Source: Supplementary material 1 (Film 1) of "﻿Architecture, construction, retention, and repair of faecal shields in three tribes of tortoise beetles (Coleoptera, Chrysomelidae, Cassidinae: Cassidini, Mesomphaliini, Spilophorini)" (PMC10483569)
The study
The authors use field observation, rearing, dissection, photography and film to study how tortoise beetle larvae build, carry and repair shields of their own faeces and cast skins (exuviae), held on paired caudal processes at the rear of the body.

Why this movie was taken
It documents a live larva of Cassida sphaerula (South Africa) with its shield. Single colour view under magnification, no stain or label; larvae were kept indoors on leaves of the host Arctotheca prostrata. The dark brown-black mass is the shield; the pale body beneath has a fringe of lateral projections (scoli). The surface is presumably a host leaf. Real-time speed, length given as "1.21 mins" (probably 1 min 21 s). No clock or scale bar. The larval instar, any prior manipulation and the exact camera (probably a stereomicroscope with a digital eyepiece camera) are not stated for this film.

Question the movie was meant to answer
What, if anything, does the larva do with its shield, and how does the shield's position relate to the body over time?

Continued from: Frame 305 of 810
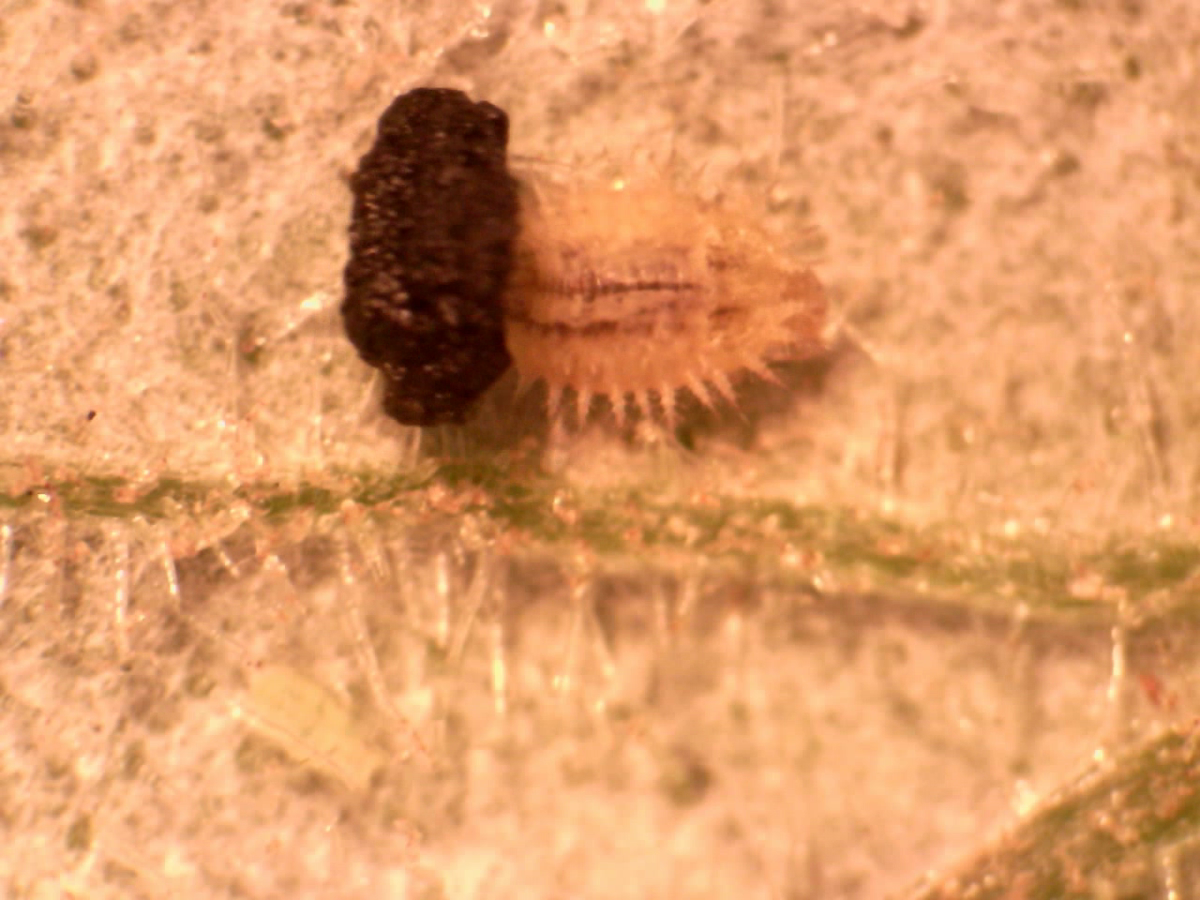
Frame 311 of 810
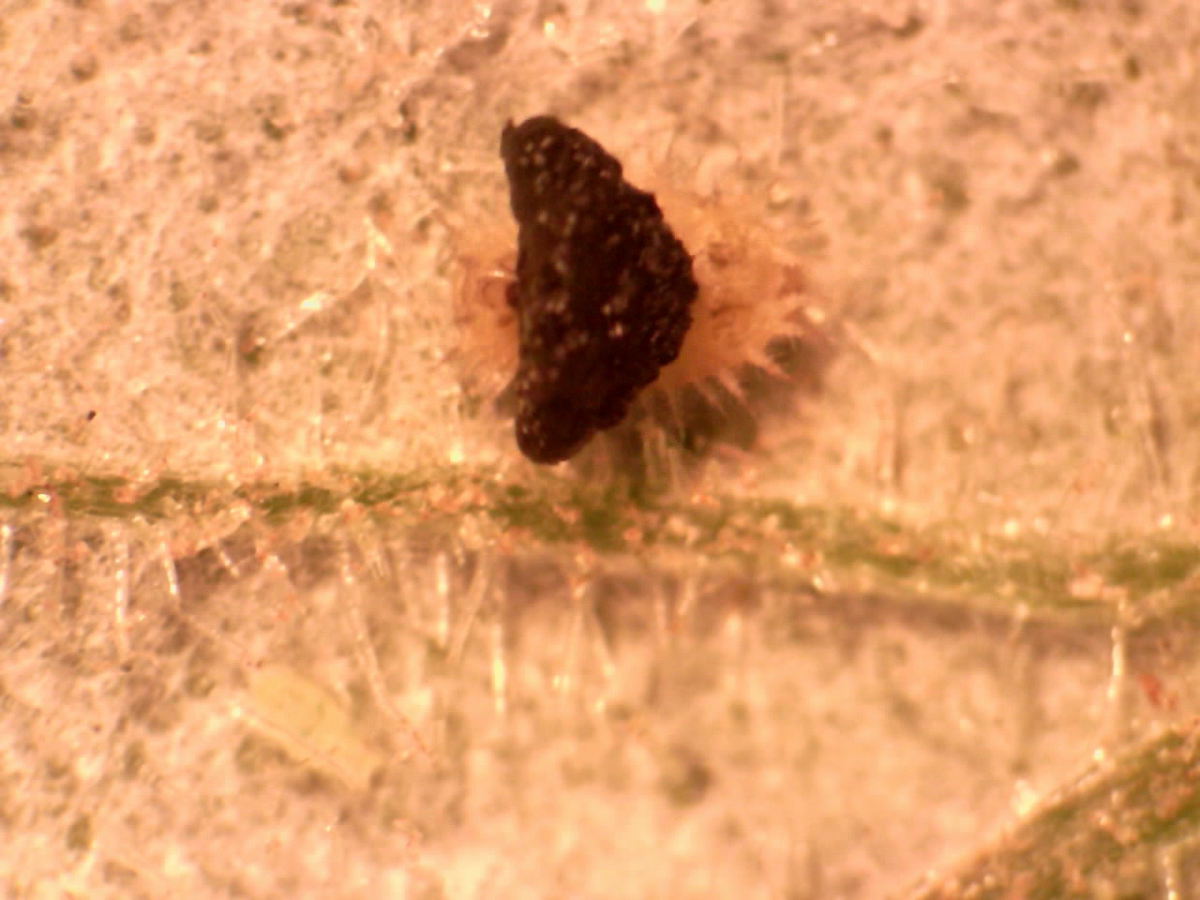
The larva swings its shield forward off its rear hold and, within about six-tenths of a second, brings it over the middle of its trunk. The load moves fastest at the start of this interval, when the grains streak along the body axis; they are sharp by the end, so it has slowed, but it is still travelling forward and has not settled. The bulging edge faces forward once more and the straighter edge rearward, which strengthens the view that the shield tips about its base rather than merely sliding.

The stub and rear scoli reappear behind the straight edge, with a reddish-brown piece entering the shield, probably the base of the caudal processes or attached cast skin. The rear scoli also draw forward late in the stroke, suggesting that abdominal muscles shorten or curl the abdomen tip to raise the load. At the same time the blunt front lobe shrinks back between the front scoli, so the larva is probably pulling its head in as the shield comes over. The legs probably keep their grip, since the mid-trunk markings hardly shift while visible.

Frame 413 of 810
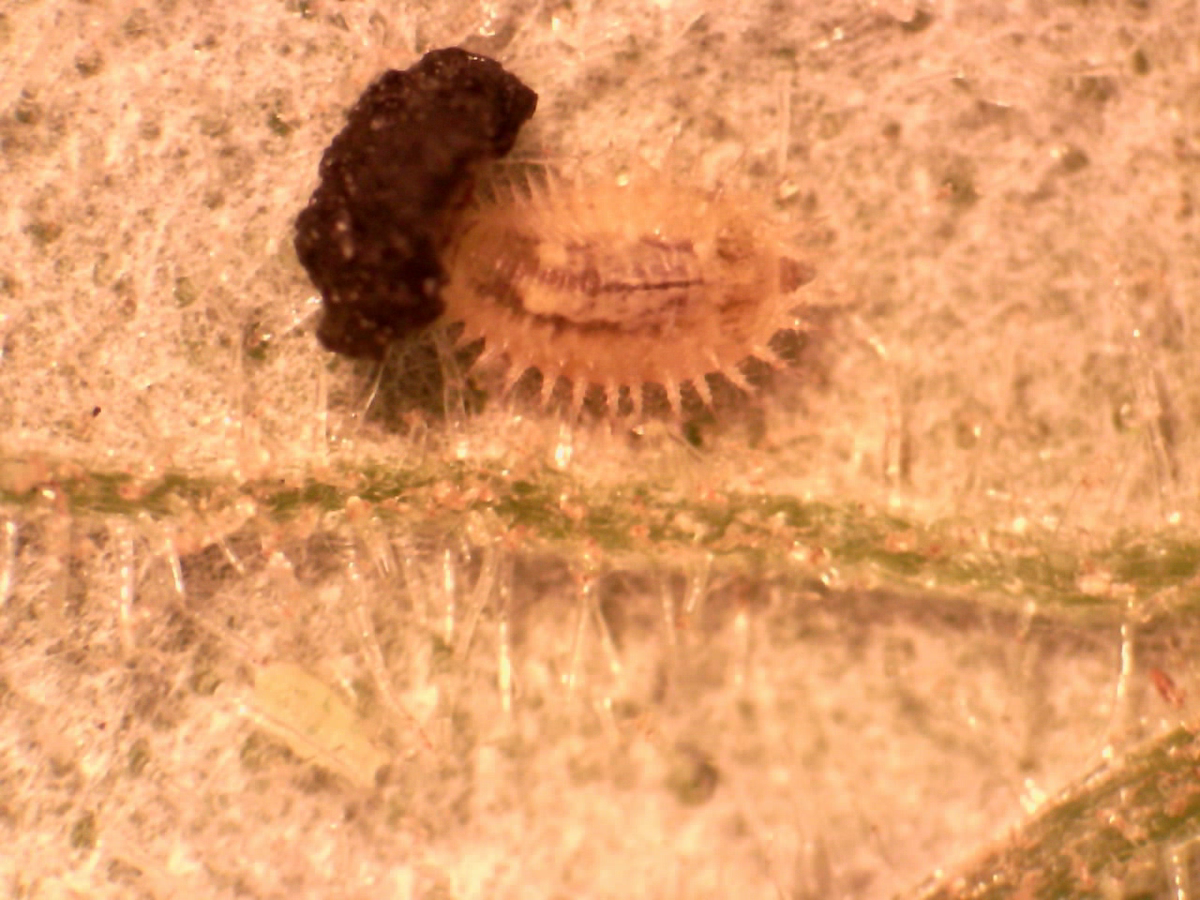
The larva swings its shield through nearly its full arc, first farther forward and then right off its back. Within about a second and a half it draws the load over its front half and toward the vein, baring the rear and the reddish-brown attachment, probably the caudal processes with cast skins. This attachment lies well forward of the rear margin, so the abdomen tip is probably curled over the trunk. The blunt front lobe withdraws, leaving only a small brown wedge between the front scoli, so the head is probably pulled in under the covered front.

The larva then eases the shield back for about two seconds and tips it behind the body over about three more, in separate pushes with near-pauses between them. The load also sweeps sideways from the vein side to the far side by about half a body length, so the abdomen probably twists as it uncurls. Partway, the load shades the back, which fits lifting; its blur says less, because the focus shifts to the leaf then. Its hollowed edge, joined to the base, ends facing forward, which strongly supports tipping about the base.

The trunk then barely moves and the shield stays behind for at least three seconds. This second long hold weakens my claim that over-the-back carriage is the resting state; both positions can be maintained.

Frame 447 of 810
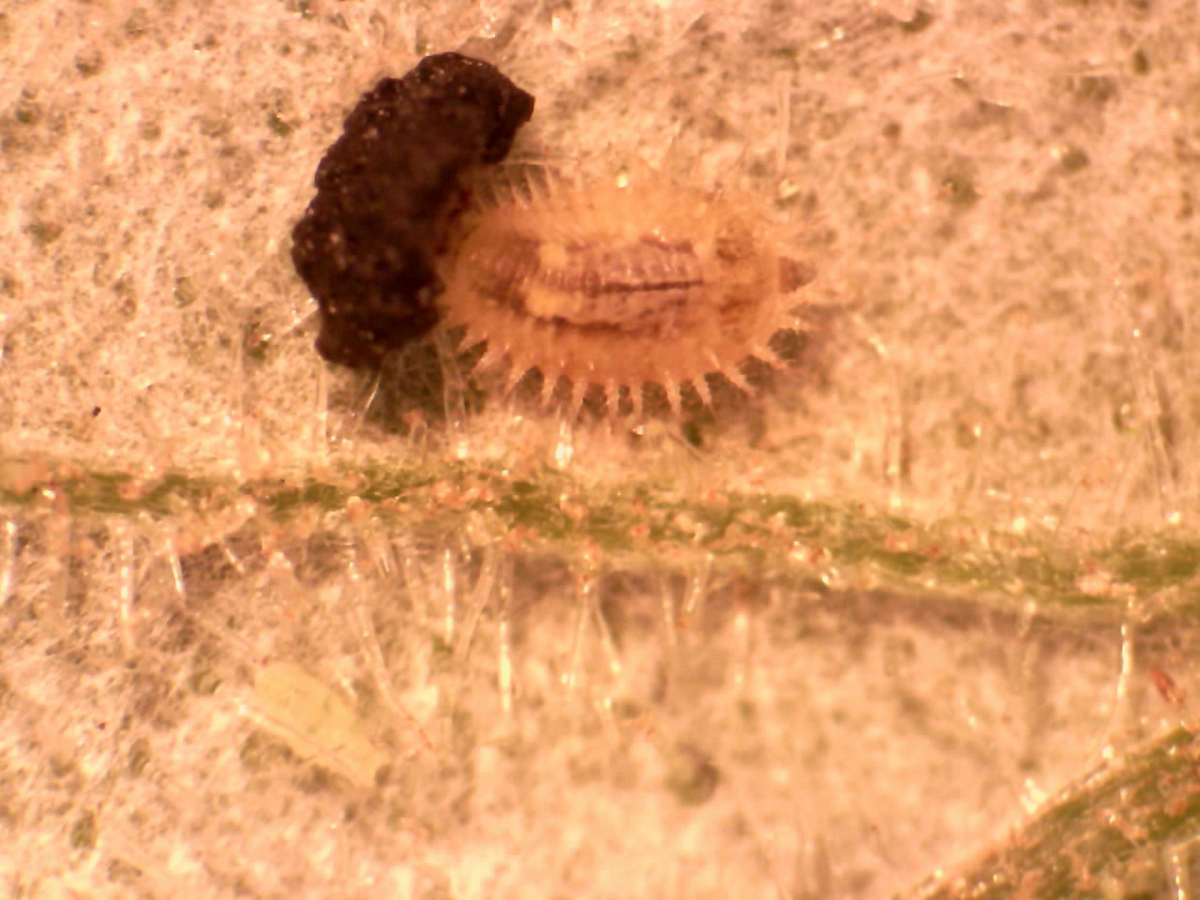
The larva keeps its shield tipped behind its body for about three more seconds, so this hold now lasts at least six seconds and strengthens the view that the rearward position is a posture it can sustain. The load creeps toward the vein by only about one per cent of body length. The trunk markings, front scoli and the brown wedge between them hardly move, so the hidden legs probably keep their grip and the larva takes no visible step; the head has not come out again. Steady muscle tone in the last abdominal segments could support the caudal processes, but the leaf hairs may also bear some of the load.

At the end the larva makes a very small adjustment: the shield shifts slightly backward and toward the vein. Because the front stays still, the abdomen tip is probably stretching or twisting slightly. This may be the lead-in to another swing or just a settling of the load; it is too small to tell.

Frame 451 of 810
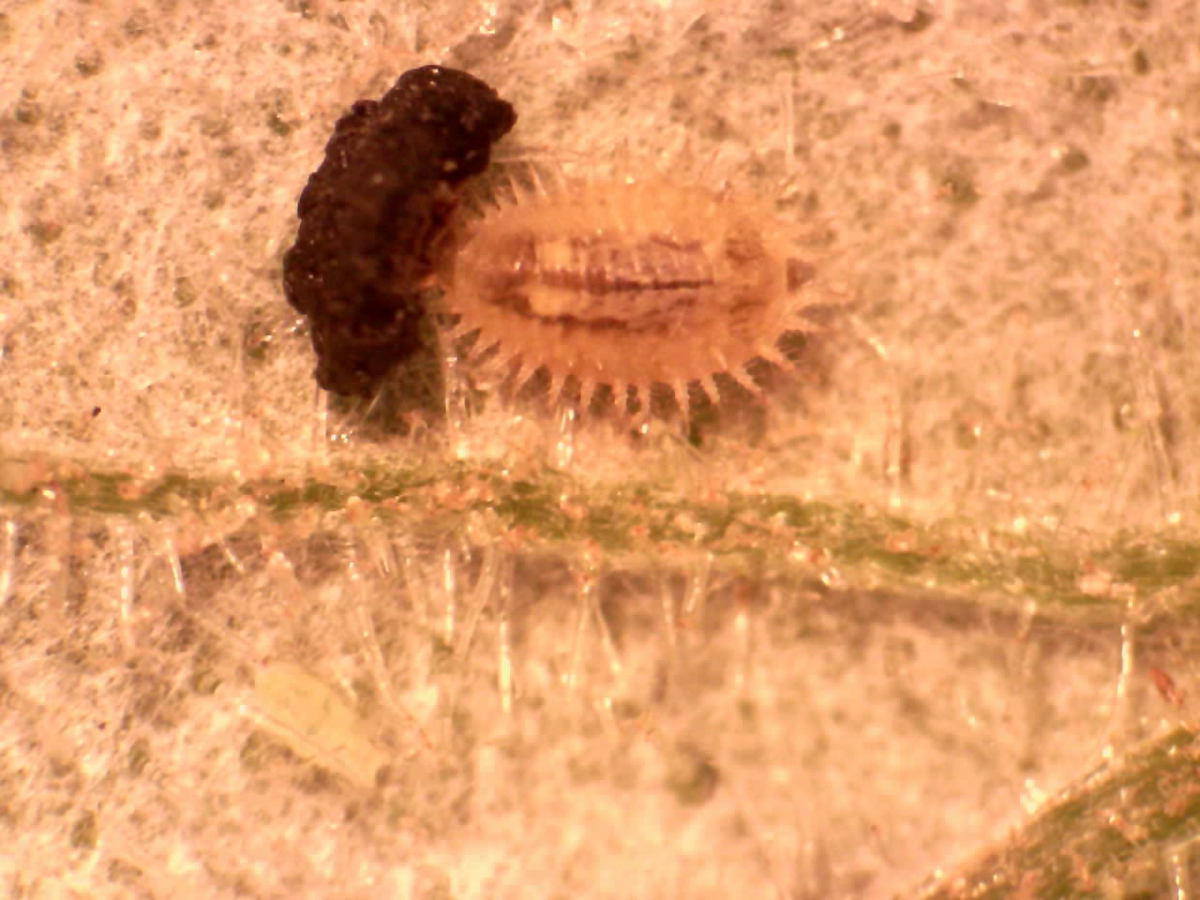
The larva ends the settled part of its hold and, within about four-tenths of a second, twists and re-tilts its shield behind it while stretching its trunk. The load swings backward and toward the vein, undoing some of its earlier skew, and becomes narrower along the body axis, so it has probably tipped closer to edge-on rather than only shifted sideways. The hollowed edge draws away from the trunk and exposes more of the reddish-brown attachment, probably the base of the caudal processes with cast skins.

The trunk markings and front scoli slide forward together by about two per cent of body length, opposite to the load. The fine transverse folds at the rear of the trunk smooth out, and the dark midline between the pale patches broadens. The last abdominal segments have therefore probably extended, opening their pleats and showing more of a dark organ or pigment band beneath. The legs may shift slightly or merely flex, since the movement is too small for a clear step. This makes the previous small shift look like the start of an active movement rather than passive settling, but whether the shield will return over the back is still undecided.

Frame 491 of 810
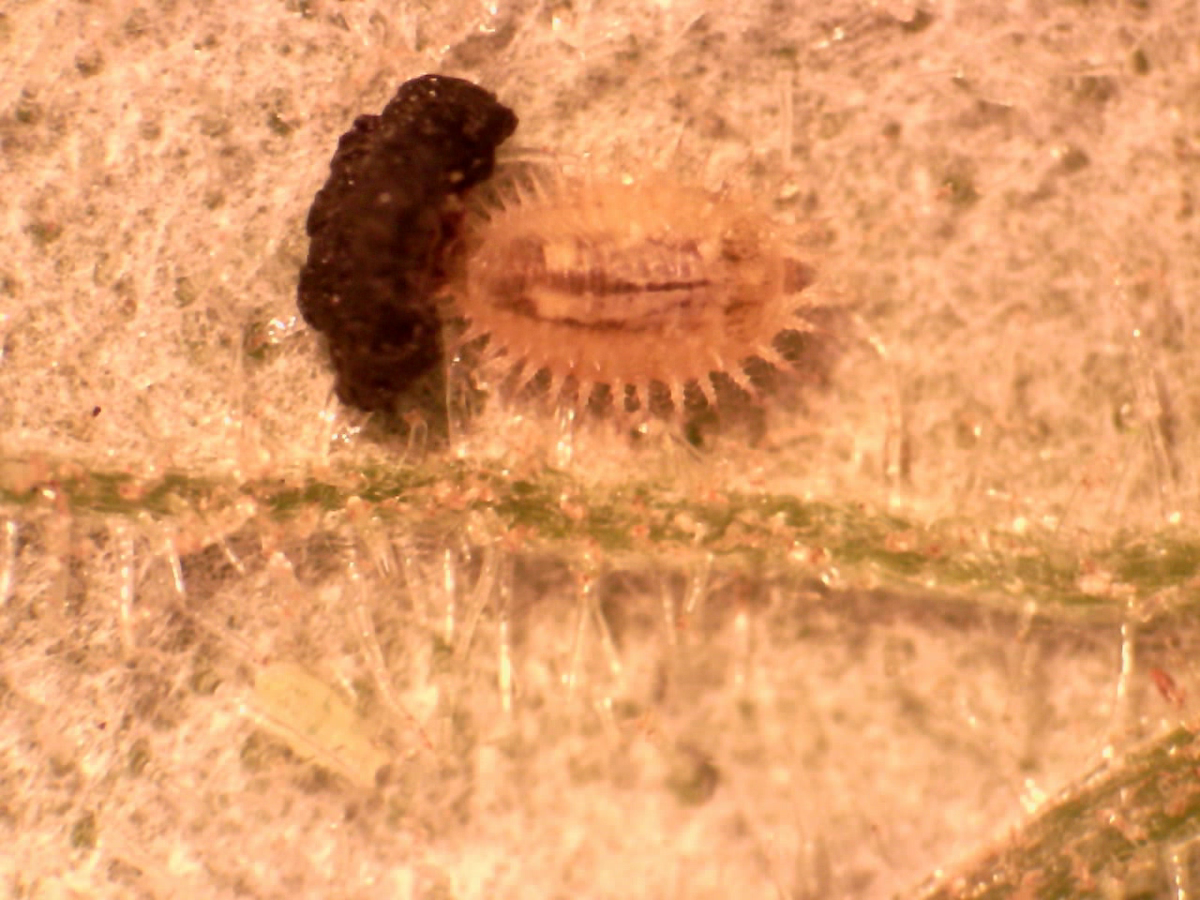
The larva still keeps its shield tipped behind it for about four more seconds, making small adjustments without a full swing, so the earlier twist has not led to a return stroke. With only that brief re-tilt interrupting it, the rearward carriage has now lasted about eleven seconds. That favours a sustained posture over a single flick, though leaf hairs may still share the load.

In the first second or so, the shield shifts a little farther toward the vein and uncovers more of the reddish-brown attachment. The trunk markings edge forward to about three per cent of body length from where they were before the twist, then ease about halfway back. The dark midline at the rear of the trunk broadens with the first of these shifts and narrows as the trunk draws back, so its look follows how far the abdomen is stretched. By the end the shield's hollowed edge has eased toward the trunk and partly covers the attachment again. The abdomen tip is probably trimming the tilt of the caudal processes through small muscle contractions. The larva takes no clear step. The late easing could begin a return, but it is too slight to tell.

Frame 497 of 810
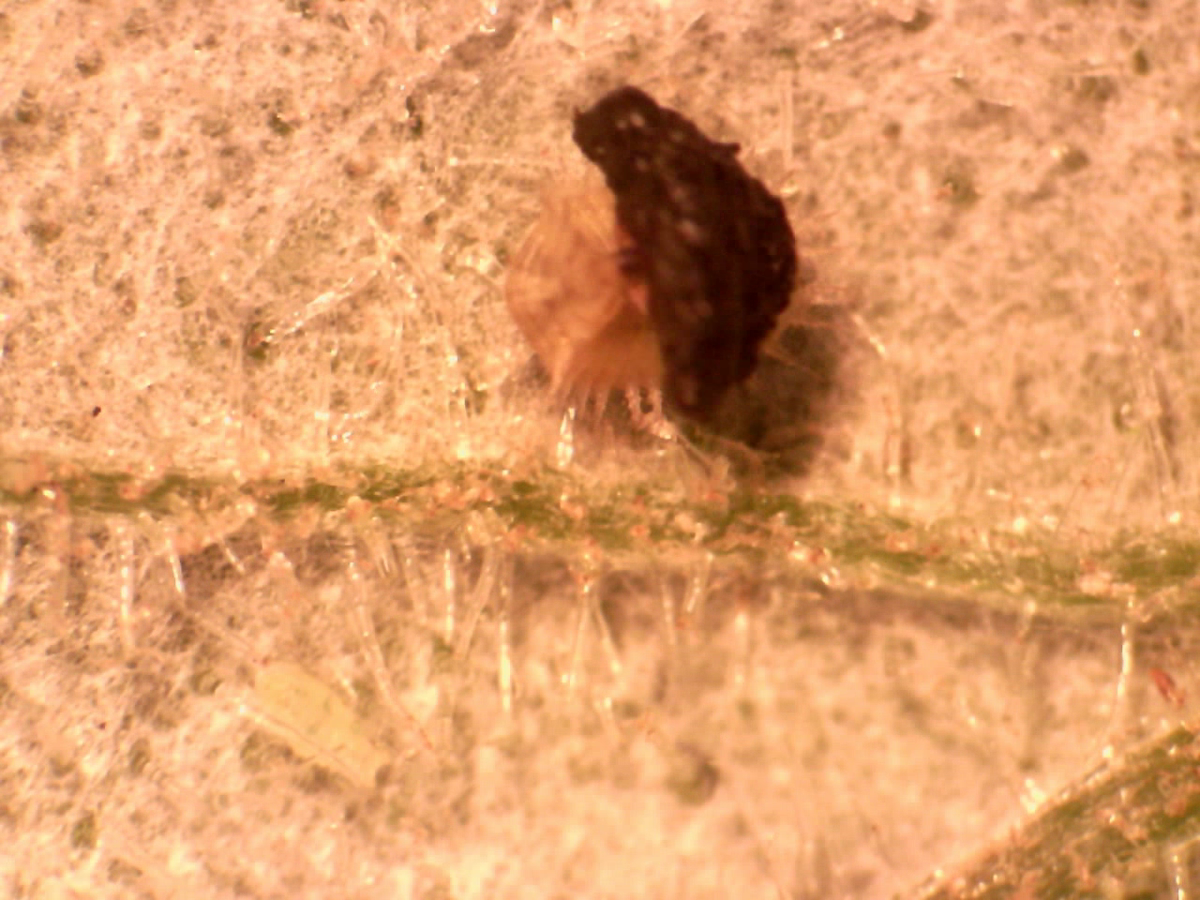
The larva ends its long rearward hold by throwing the shield forward over its thorax and head end in about six-tenths of a second, carrying its centre roughly four-fifths of a body length. The slight easing noted last time was therefore probably the lead-in. The load blurs as it leaves the rear, is still streaked over the mid-trunk, and has slowed sharply by the end, with its bulging edge facing forward again.

The rear margin draws forward and becomes a smooth, rounded surface with folds converging on the reddish-brown attachment, as in the earlier forward draw, while the dark lines and pale patches disappear. Abdominal muscles have probably curled the tip up over the back so strongly that we now see its rear face or underside, which supports flexion of the abdomen, not of the processes themselves, as the main drive. The front scoli and the brown wedge between them are still in place late in the stroke, so the legs probably hold.

This carriage shields the front but exposes the rear; no attacker is visible.

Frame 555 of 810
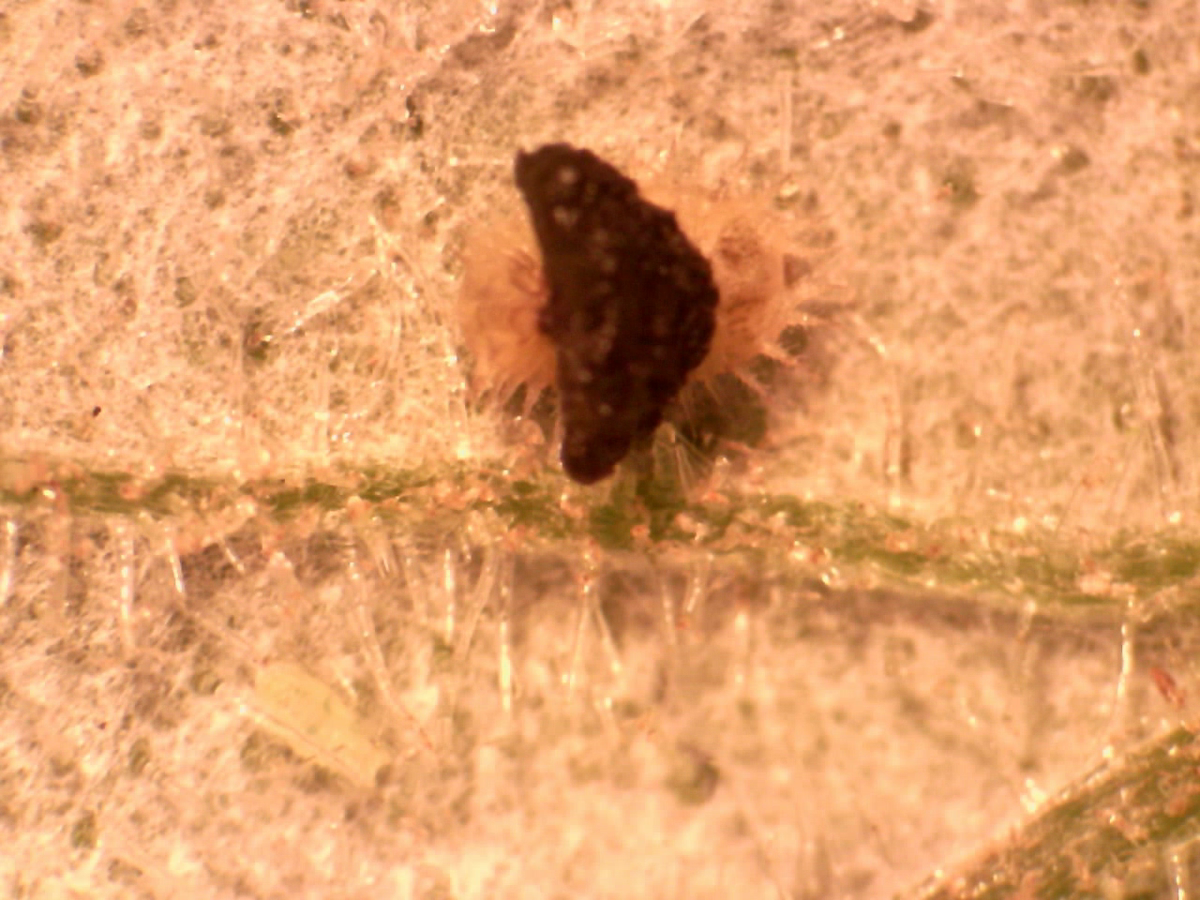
The larva relaxes its extreme forward throw and settles the shield over mid-trunk, a position it can also hold. Most of the return takes about two to three seconds, much slower than the half-second throw. The load retreats from the front, uncovering the fringed thorax or head region, while the rear margin moves back as the abdomen tip probably uncurls partway. The legs probably keep their grip, since the front scoli stay put once visible.

As the load slows, a small pale-pink piece shows beside the reddish-brown attachment, perhaps a caudal process base or the extensible anus; no new faeces visibly emerge. Over the next second the shield's face broadens and hides that junction while the trunk barely moves, so the abdomen tip is probably adjusting its tilt. A slight rearward shift follows over the last three seconds. The larva thus seems to hold its shield at graded positions, not just two, perhaps by balancing opposing abdominal muscles.

